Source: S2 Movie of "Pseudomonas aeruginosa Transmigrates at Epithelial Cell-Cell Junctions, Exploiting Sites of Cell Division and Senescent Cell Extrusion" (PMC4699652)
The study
The authors add the bacterium Pseudomonas aeruginosa to epithelial cell layers grown on glass and follow bacteria and host cells by live 3D microscopy, to study how the bacterium interacts with an epithelial barrier. They compare two cell lines, MDCK and A549, and wild-type bacteria with mutants.

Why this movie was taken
It is the A549 counterpart of a similar movie of an MDCK layer. A confluent layer of A549 cells expressing EGFP (green, fills the cells) is infected with wild-type P. aeruginosa strain CHA expressing mCherry (red). Each frame is a single-panel 3D reconstruction of about 30 confocal planes, 0.4 µm apart, after deconvolution, seen from the bottom side of the layer. The white lines are the box drawn around the imaged volume. The printed clock runs from 02:30 to 04:30, apparently hours:minutes after infection; 13 frames would then be about 10 min apart, although the methods state 15 min. No labelled scale bar.

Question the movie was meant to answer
Do bacteria appear at the underside of the A549 layer, and if so when and where, and does the cell layer change over this time?

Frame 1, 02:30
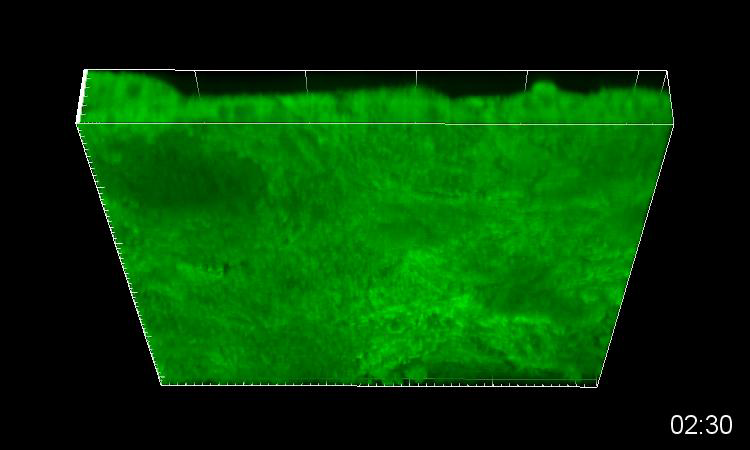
The A549 layer is still an almost continuous sheet at 02:30, with no bacteria detectable at its underside. A549 cells derive from a lung adenocarcinoma and resemble alveolar type II cells, but as known from other work they seal poorly, with an electrical resistance near 28 ohm cm² (PMC5079558). Cytosolic EGFP reports both where cell bodies cover the glass and whether their membranes hold: retraction would open dark gaps, and permeabilised cells would dim as EGFP leaks out.

The bacterium, presumably added above the layer, is motile, and strain CHA has an active type III secretion system (PMC4004566) that injects toxins such as ExoS and ExoT. In other cells these inactivate Rho, Rac and Cdc42, disrupting actin so that cells round up and detach (PMC3706959). The experiment asks whether bacteria get past the cells to the basal side, and whether the cells yield first.

For now basal EGFP is streaked where spread cells probably overlap, and the cut edge shows a layer of uneven height with domed cell tops. Two weak places already exist: a short row of dark pits near the large dim patch, and a shaded recess at the near margin. The broad dim patches still contain EGFP, so they are probably raised, thin or weakly expressing cells rather than gaps; similar patches lie under the intact MDCK layer of the companion movie. Apical bacteria could be hidden by the cells in this view.

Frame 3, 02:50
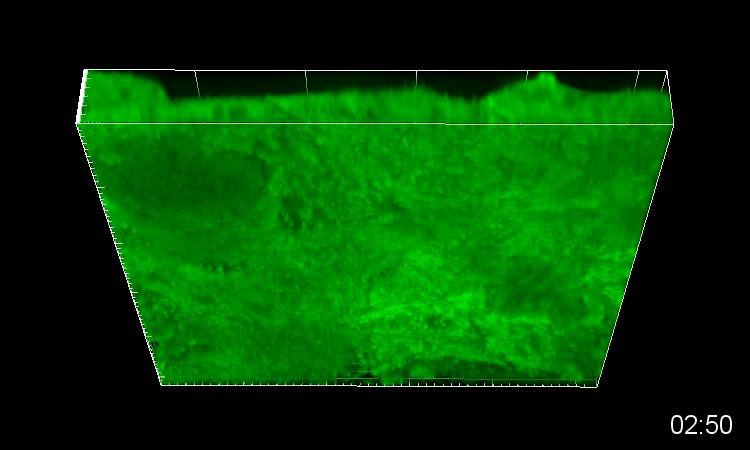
The A549 cells are beginning to loosen from the glass in a few small places, while the sheet as a whole still holds and no mCherry bacteria are detectable beneath it. By 02:50 a cluster of dark pits has opened beside the large dim patch, with smaller ones near the margins of the imaged volume; most of this appears after 02:40. The dim patches have also gained crisper borders, which supports thin or lifted cell areas meeting better-attached neighbours.

At the cut edge, one low apical dome rises into a broad peak over the same ten minutes, so a cell there is probably contracting or rounding up, or moving into the cut plane. Small basal retractions and rounding would fit early actin collapse by injected ExoS and ExoT, but ordinary A549 movement or division could look the same. EGFP has not dimmed broadly, so there is no sign of widespread membrane permeabilisation.

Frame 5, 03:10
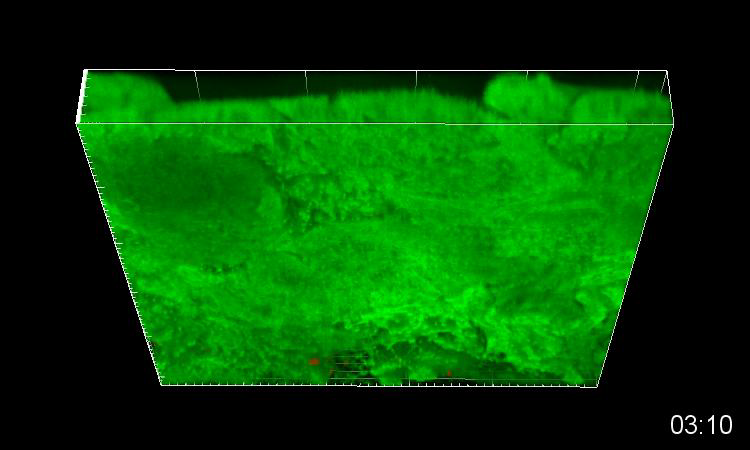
The first bacteria have reached the underside of the A549 layer, where the cells had already given way. By 03:10 a few mCherry spots lie in and beside the dark opening at the near margin, one just outside it against a cell's basal face. Because this opening was already present at 02:50, before clear mCherry signal, the bacteria probably came through or spread from it, although their route is not visible.

The neighbouring cell is pulling back: its basal edge becomes ragged and scalloped between 02:50 and 03:10, with thin strands that are probably retraction fibres still holding the glass. The pits beside the large dim patch spread into a wider honeycomb with no bacteria detectable there, so cells can loosen without bacteria beneath them. At the cut edge, the peak rounds into a dome and clefts separate it from neighbours, strengthening the case for contraction and weakened cell contacts. Toxin-driven actin collapse would fit. EGFP remains bright, arguing against widespread lysis.

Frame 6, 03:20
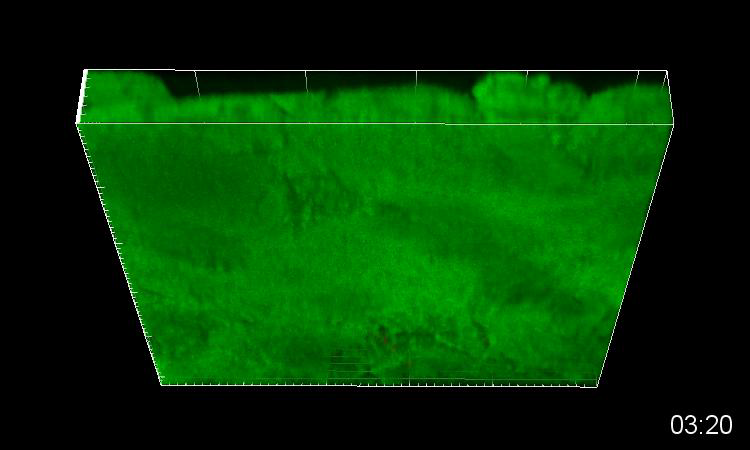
The bacteria have not yet spread widely beneath the layer: at 03:20 the only detectable mCherry signal is three faint spots or short streaks, two within the ragged, retracting cell margin, a little farther in than the spots at 03:10, and a third, fainter one inside the opening. The earlier spots beside the opening are no longer detectable. Individual bacteria may have moved along the gaps left by retraction, but ten-minute sampling cannot link them, and others may simply be too faint.

EGFP dims and loses fine texture everywhere at once, while mCherry also weakens and the cell tops sit slightly higher in the volume, so a focus shift is more likely than leakage through permeabilised membranes. For the same reason, the softer honeycomb and paler opening should not be read as cells re-spreading.

At the cut edge, the rounded cell mass has become broader and lobed, with a deeper cleft toward its neighbour. This suggests continued contraction or blebbing and loosening contacts, consistent with toxin-driven actin collapse but not proof of it.

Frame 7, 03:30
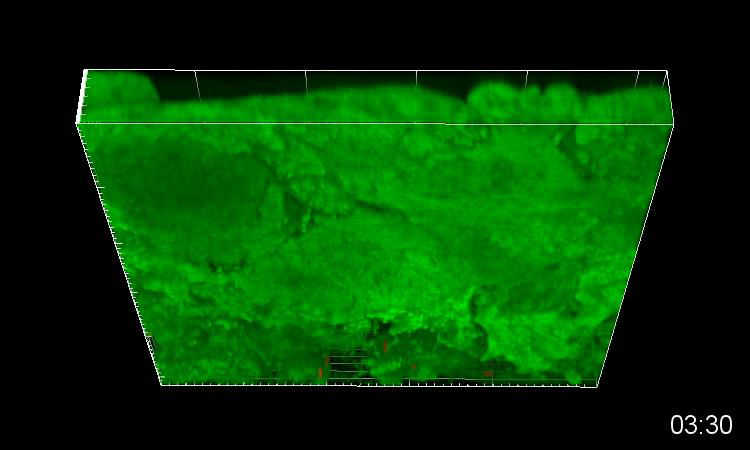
The A549 sheet is now parting along cell borders well beyond the first opening, while the detectable bacteria are still confined to that opening. At 03:30 the honeycomb beside the large dim patch has resolved into outlined cell edges around a dark gap, a long cleft runs from it toward the centre, and a crevice opens under the cell on the outer side of the lobed mass. None of these holds detectable mCherry, so cells again let go of each other before bacteria are seen beneath them.

About five mCherry spots or short streaks lie in or beside the near-margin opening. Two occupy nearly the same places as faint signals at 03:20, so some bacteria may have lodged there, though different bacteria could occupy the same sites. The cells around this zone have pulled back further or lifted: their basal edge is sharply ragged, and the curved cleft between two of them, faint at 03:00, is now deep. Dim EGFP within the zone suggests raised or thin cell parts rather than wholly bare glass. At the cut edge, the rounded mass splits into several lobes, fitting contraction or blebbing, possibly from toxin-driven actin collapse.

EGFP brightness and texture have returned, supporting a focus shift at 03:20 rather than leakage; some of the apparent gain in bacteria and gap sharpness may therefore be recovered focus.

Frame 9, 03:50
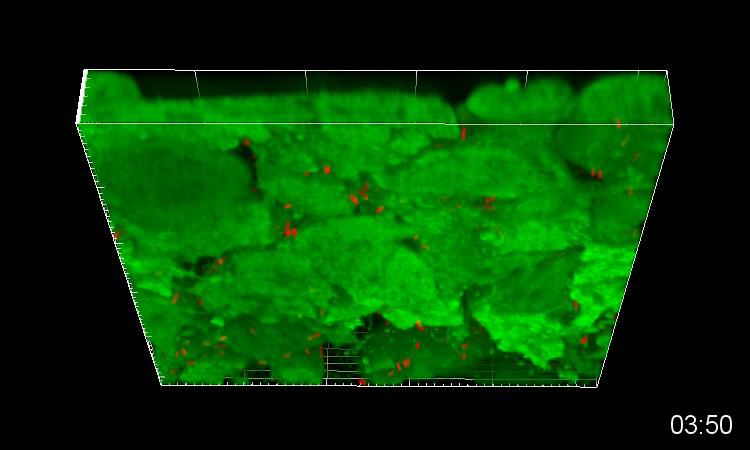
Bacteria are now beneath or between A549 cells across the whole field, and the sheet that was parting along its borders at 03:30 is openly split. At 03:40 the mCherry signal was still sparse, though faint spots had reached the honeycomb beside the large dim patch, which had loosened before bacteria were detectable there. By 03:50 there are more than forty spots, many in clefts and at cell margins, including one at the hole that has opened where a row of pits stood at 02:30. In the companion MDCK movie, bacteria spread from one breach as a connected, branching front within about 20 minutes. Here the spots are scattered with no visible front, which favours several entries, although ten-minute sampling cannot exclude fast movement from one.

The cells form distinct, sharply edged islands, and more bare glass shows near the first opening. At the cut edge, a deep cleft isolates the lobed mass, now smoother, still carrying a small knob on top, while its outer neighbour has domed up since 03:30. Widespread contraction and loss of adhesion fit ExoS/ExoT-driven actin collapse, though the toxins are not visible. The cells keep their EGFP, so retraction still precedes any general lysis.

The sudden sharpening may partly reflect a focus shift exposing clefts and bacteria slightly above the glass.

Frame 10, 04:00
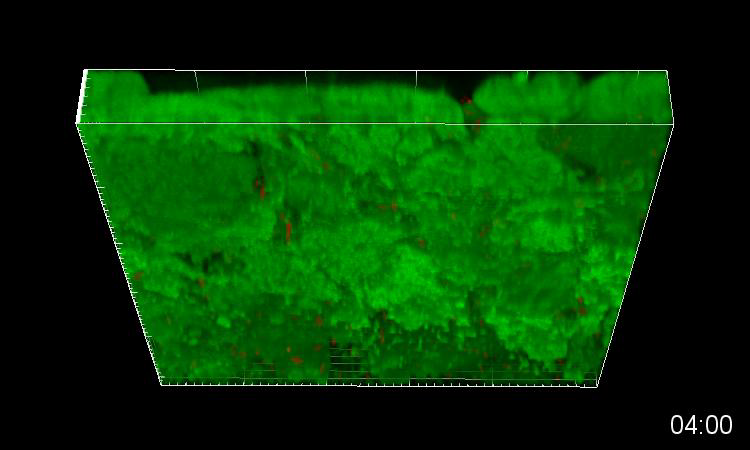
Bacteria now lie within a gap between A549 cells, the clearest sign so far that they can use the space between cells. At the cut edge, mCherry spots sit partway up the deep cleft beside the lobed mass, where at 03:50 a spot lay near its base. This fits passage between separated cells, the route favoured in other epithelia (PMC5770805), although still frames cannot show direction or whether these bacteria later reach the glass. Beneath the layer, fainter mCherry signal remains scattered across the field and persists near two earlier sites, one by the large dim patch and one near a side margin, so some bacteria may be lodged there.

The lobed mass and its outer neighbour now reach the top of the imaged volume, so their full height is cut off; the small knob is still on the mass, and no further rounding can be claimed. Elsewhere, clefts and mCherry signal soften together while cell tops sit higher all along the cut edge, so a focus shift is likelier than resealing or bacterial departure. The sharply separated islands at 03:50 therefore probably overstated how suddenly the sheet came apart. EGFP still fills the cells, giving no clear sign of general lysis.

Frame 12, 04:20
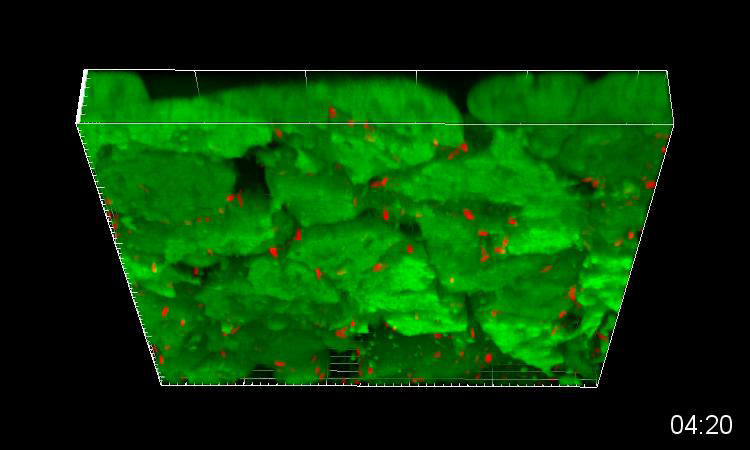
Bacteria are now more numerous beneath and between A549 cells across the whole field, and the cells are still pulling apart. The rise from 04:00 to 04:10 is partly returning focus, because mCherry brightens and the count only regains about its 03:50 level. But by 04:20, another sharp view, there are roughly twice as many spots as at 03:50, so arrivals, growth or both have added bacteria. Many lie along cell borders and some against basal faces. At 04:10 one sits at the foot of the cleft beside the lobed mass, and at 04:20 a cluster lies just beneath it, consistent with passage down that gap, though the route is untracked.

The opening beside the large dim patch widens at each step and its dark area has more than doubled between 04:10 and 04:20, supporting real retraction. At the cut edge, the cell on the other side of the cleft humps up again, to about the height it stood above its thin flank at 03:30–03:40. This could be contraction, as expected if ExoS/ExoT collapse actin, but its height fluctuates, so one rise does not date its failure.

The sharply outlined islands reappear, so clefts seen at 03:50 probably persisted, although focus exaggerates their abrupt return. Cells retain EGFP, arguing against widespread lysis.

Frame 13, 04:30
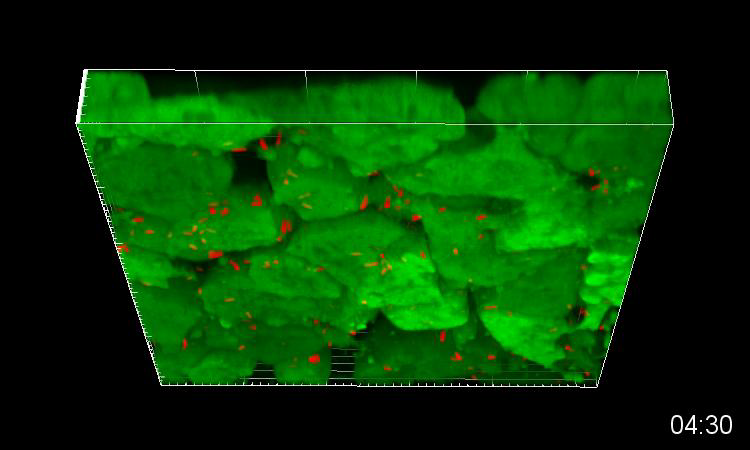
The A549 cells end the movie as separate, smooth-edged bodies with bacteria moving about beneath and between them. From 04:20 to 04:30 the basal margins go from ragged to rounded, and the openings beside the large dim patch and at the near margin become more cleanly outlined. Many thin strands and small EGFP-bearing bits there are gone, so the last retraction fibres have probably let go, as expected if ExoS/ExoT collapse actin, although a small focus change could also smooth the edges.

mCherry bacteria have redistributed rather than clearly increased. The groups at the foot of the cut-edge cleft and beneath a central cell have gone or thinned, while new groups lie at opening margins and as distinct rods against basal faces. Most are therefore probably motile, not lodged. Rods overlapping EGFP need not be inside cells.

EGFP is still retained, so over these two hours the layer failed by retraction and cell separation, without widespread lysis; local loosening preceded the first detectable basal bacteria.

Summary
A549 cells form a thin, overlapping sheet whose barrier depends on spreading, adhesion to glass and cell-cell contacts. At 02:30 this sheet is almost continuous, with only a row of small pits and a shaded recess at its underside and no mCherry bacteria detectable there. More basal openings appear by 02:50, and the first bacteria lie in and beside one of them at 03:10. Cell margins there become ragged and withdraw, and by 03:30 clefts open along borders elsewhere in the field, still without detectable bacteria, while cells at the cut edge round up. Bacteria are sparse until 03:40, scattered across the field by 03:50, and about twice as many by 04:20. At 04:00 some sit partway up a cleft between cells. By 04:30 the cells are separate, smooth-edged bodies, with bacteria in the gaps and against basal faces. Cells keep most of their EGFP, so the layer fails by retraction rather than widespread lysis. In other cells, ExoS and ExoT inactivate Rho-family GTPases and disrupt actin, rounding and detaching cells (PMC3706959); this probably drives the retraction here, but the movie shows neither toxin nor actin. Focus shifts exaggerate some abrupt changes.

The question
Yes: bacteria appear at the underside from 03:10, first in and beside an opening at the near margin. They remain few and local at 03:30, then occupy borders, openings and basal faces across the field from 03:50, most clearly at 04:20 and 04:30. The cell layer changes markedly, from a nearly continuous sheet at 02:30 to separated cells at 04:30. The companion MDCK layer differs: it stays a sheet until bacteria emerge beneath it near 03:10 at one place, and they then spread as a connected front. The movie answers presence, place and layer change clearly, but timing only partly, because faint bacteria could be missed and focus varies. It does not establish the route: 04:00 supports passage between cells, but no bacterium is tracked through. Without an uninfected or mutant A549 control, it cannot prove cause.

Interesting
1. Local loosening precedes detectable basal bacteria: pits and openings at 02:30–02:50 versus 03:10, and border clefts at 03:30 before bacteria show there. Apical bacteria may inject toxin and weaken adhesion from above; the apical face of polarised epithelia resists injection (PMC5770805), but poorly sealed A549 cells may not. Order moderately sure, cause uncertain. Secreted proteases or ordinary A549 movement could contribute. Test: image the apical side too, with a basal adhesion marker, and type III secretion and protease mutants.

2. Cells change shape at different times: the lobed mass rounds from 02:50 to 03:10, while its outer neighbour domes up only at about 03:40–03:50, and the cell across the cleft rises, falls and rises again. Injected dose, bacterial contact or cell-cycle state may differ. Asynchrony fairly sure, reason a guess. Test: combine an injection reporter with live actin imaging, and score bacteria per cell.

3. At 04:30 some mCherry rods overlap EGFP at basal faces, while others collect at gap margins. They could be attached, trapped beneath cells or internalised; position fairly sure, internalisation unsupported. Test: optical sections with a membrane dye, inside/outside staining, gentamicin protection, and faster tracking of wild-type and flagellar or pilus mutants.

